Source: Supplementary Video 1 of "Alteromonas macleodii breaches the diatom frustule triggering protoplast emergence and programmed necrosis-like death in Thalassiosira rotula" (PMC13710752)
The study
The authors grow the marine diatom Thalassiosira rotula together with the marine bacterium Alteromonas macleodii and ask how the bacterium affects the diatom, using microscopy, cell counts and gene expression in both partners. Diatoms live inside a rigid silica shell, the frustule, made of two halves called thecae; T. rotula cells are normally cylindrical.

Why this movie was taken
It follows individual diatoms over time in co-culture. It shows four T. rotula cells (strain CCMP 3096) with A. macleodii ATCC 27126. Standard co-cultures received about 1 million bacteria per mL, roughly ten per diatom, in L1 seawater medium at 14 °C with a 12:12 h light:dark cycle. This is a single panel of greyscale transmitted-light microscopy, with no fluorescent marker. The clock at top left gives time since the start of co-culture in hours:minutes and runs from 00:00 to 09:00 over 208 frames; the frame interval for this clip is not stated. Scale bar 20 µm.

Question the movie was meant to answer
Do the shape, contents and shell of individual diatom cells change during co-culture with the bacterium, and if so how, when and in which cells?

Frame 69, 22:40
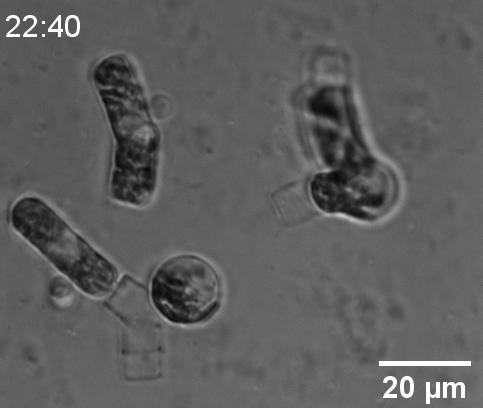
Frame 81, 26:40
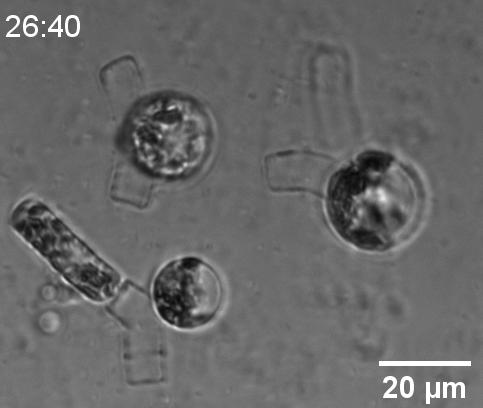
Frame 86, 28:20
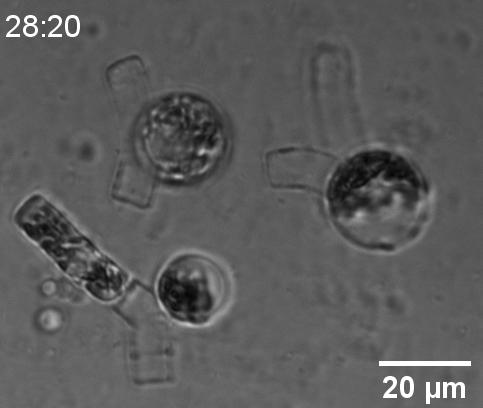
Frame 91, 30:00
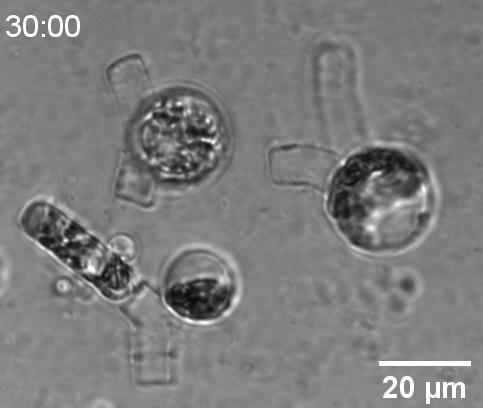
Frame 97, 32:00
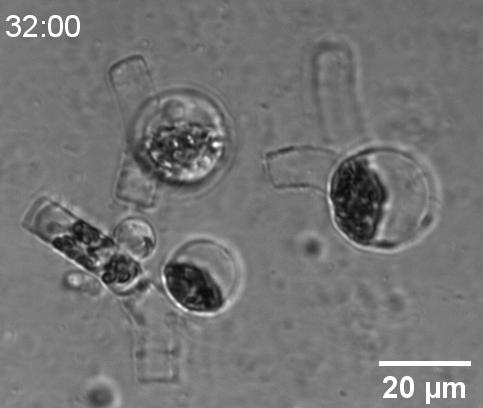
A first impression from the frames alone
Living protoplasts leave their shells through a side opening and round up intact. Seen: over about 17 h all four cells go from filled cylinders to intact plastid-bearing spheres beside empty shell parts. Each exits at a flank rather than through a valve end, and no visible cloud of contents is released. Known: diatoms normally part their thecae only during division or sexual and vegetative enlargement stages, and sudden wall failure usually means lysis. Inference: the girdle joint or its organic cement fails locally while the plasma membrane stays sealed, so turgor extrudes a live cell. Four of four cells doing this makes it the central result, but the movie has no bacteria-free control.

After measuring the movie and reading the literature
Diatoms leave their glass shells as spheres
When grown with a marine bacterium, four of four filmed diatoms (and three of four in a second movie) opened their shells and slid out as intact-looking balls, some of which later burst, which is the central and fully reported result of the source paper.

The first reader's description holds in four of four cells. Over 69 h (the printed clock wraps at 60 h) each Thalassiosira rotula cell changes from a filled cylinder to a plastid-bearing sphere beside two empty shell pieces. The cell kinks or a clear bleb appears at the flank, the contents draw back from the shell ends, and the cell squeezes out. The four are free at about 21:20, 24:40, 25:40 and 34:20. Empty shells remain in place, so drift or focus cannot explain it.

The exit is not lysis. Background texture shows no jump at any of the four exits, while the same measure rises 84 MAD when one sphere bursts at 37:00 and 8.7 MAD when two burst at 53:00. A faint leak could escape this test, and vesicles appear beside at least two cells beforehand, so 'no release' is too strong.

Video 2 repeats the event in three of four cells, giving seven of eight overall. One of those seems to leave near an end, so flank exit is not universal, and one cell never leaves. Video 3 shows only finished spheres.

What cannot be tested here comes first for the mechanism: there is no control movie, no turgor measurement, no girdle-band imaging and no viability dye. That girdle cement fails and turgor expels a living cell is therefore inference. Spheres do swell after exit, in five of five measurable cases, but this does not show what drove the exit. Nor does swelling set the bursting time: one cell burst after growing about 1.4 times in volume, while three Video 2 spheres reached 1.7 to 2.9 times and survived, one shrinking again.

The source paper is about exactly this. It describes bending at the midpoint, a protrusion at the junction of the thecae and full emergence, using frames of this movie. It gives the missing controls: 99.3% with bacteria, 3% without, 97.4% with axenic diatoms, and a dose response. Contact is needed and lysis follows from 36 h; sexual markers are not induced. Protoplasts also arise in ageing cultures and other diatoms. The authors favour a diatom-driven, necrosis-like programme and note that proteases rise too late; a reviewer notes the molecular mechanism is unidentified.

The nearest other papers opened report leaking or digested T. pseudonana, not intact emergence. The finding is real but is the paper's headline; only the swelling measurements are left over, and they are a small addition.

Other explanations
1. Primary lysis of wall and cell: against, no texture jump at 4 of 4 exits though the same measure detects two burst events, and spheres persist about 16 h to more than 34 h. 0.03.
2. Sexual or auxospore stage: similar shape; against, sexual markers unchanged or down, no return to cylinders or new shells (paper). 0.02.
3. Light, chamber or ageing stress without bacteria: for, untreated old cultures reach about 20% and other diatoms form protoplasts too; no control movie exists; against, 3% in 72-h controls and rising response with bacterial dose, from about 20% to 90%. Sole cause 0.03.
4. Within bacterial induction, digestion of the joint by the bacterium (about 0.25) against a diatom-driven programme (about 0.6): the movie cannot separate them; protease timing favours the second.
5. Drift or focus artefact: excluded by empty shells left behind and repetition in Video 2. Below 0.01.

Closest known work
PMC13710752 (opened): the source; same cells and event, fully reported. Nothing about the observation is left as new. PMC10653928 (opened, passages): Alteromonas attaches to and breaks down T. pseudonana, protease-dependent, with cell leakage; same genus and attachment, but no intact emergence in the passages read. PMC4763246 (opened, passages): chitinase-producing bacterium breaches T. pseudonana walls with organelle destruction, not intact exit. Search results only, not opened: PMC3117869 (Kordia protease lysis), PMC12896292 (Ekhidna algicida genome; the source cites Ekhidna for protoplasts in T. oceanica, a check, not checked at origin), PMC13059764 (A. macleodii EP on T. pseudonana).

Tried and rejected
Swelling as trigger of lysis: tested in Video 2 and not supported. Circle fits for the top-left and lower-left Video 1 spheres rejected in three attempts because overlays lock on plastids or miss the rim. The constrained fits in a check also lagged the late right sphere; a check overlays replaced them. The last Video 2 top fit (frame 208) also misses the rim slightly and was not used. Summed darkness as leakage test rejected as confounded. Cylinder-to-sphere volume conservation too imprecise to prove sealing. Chain cells not separable for individual lengths.

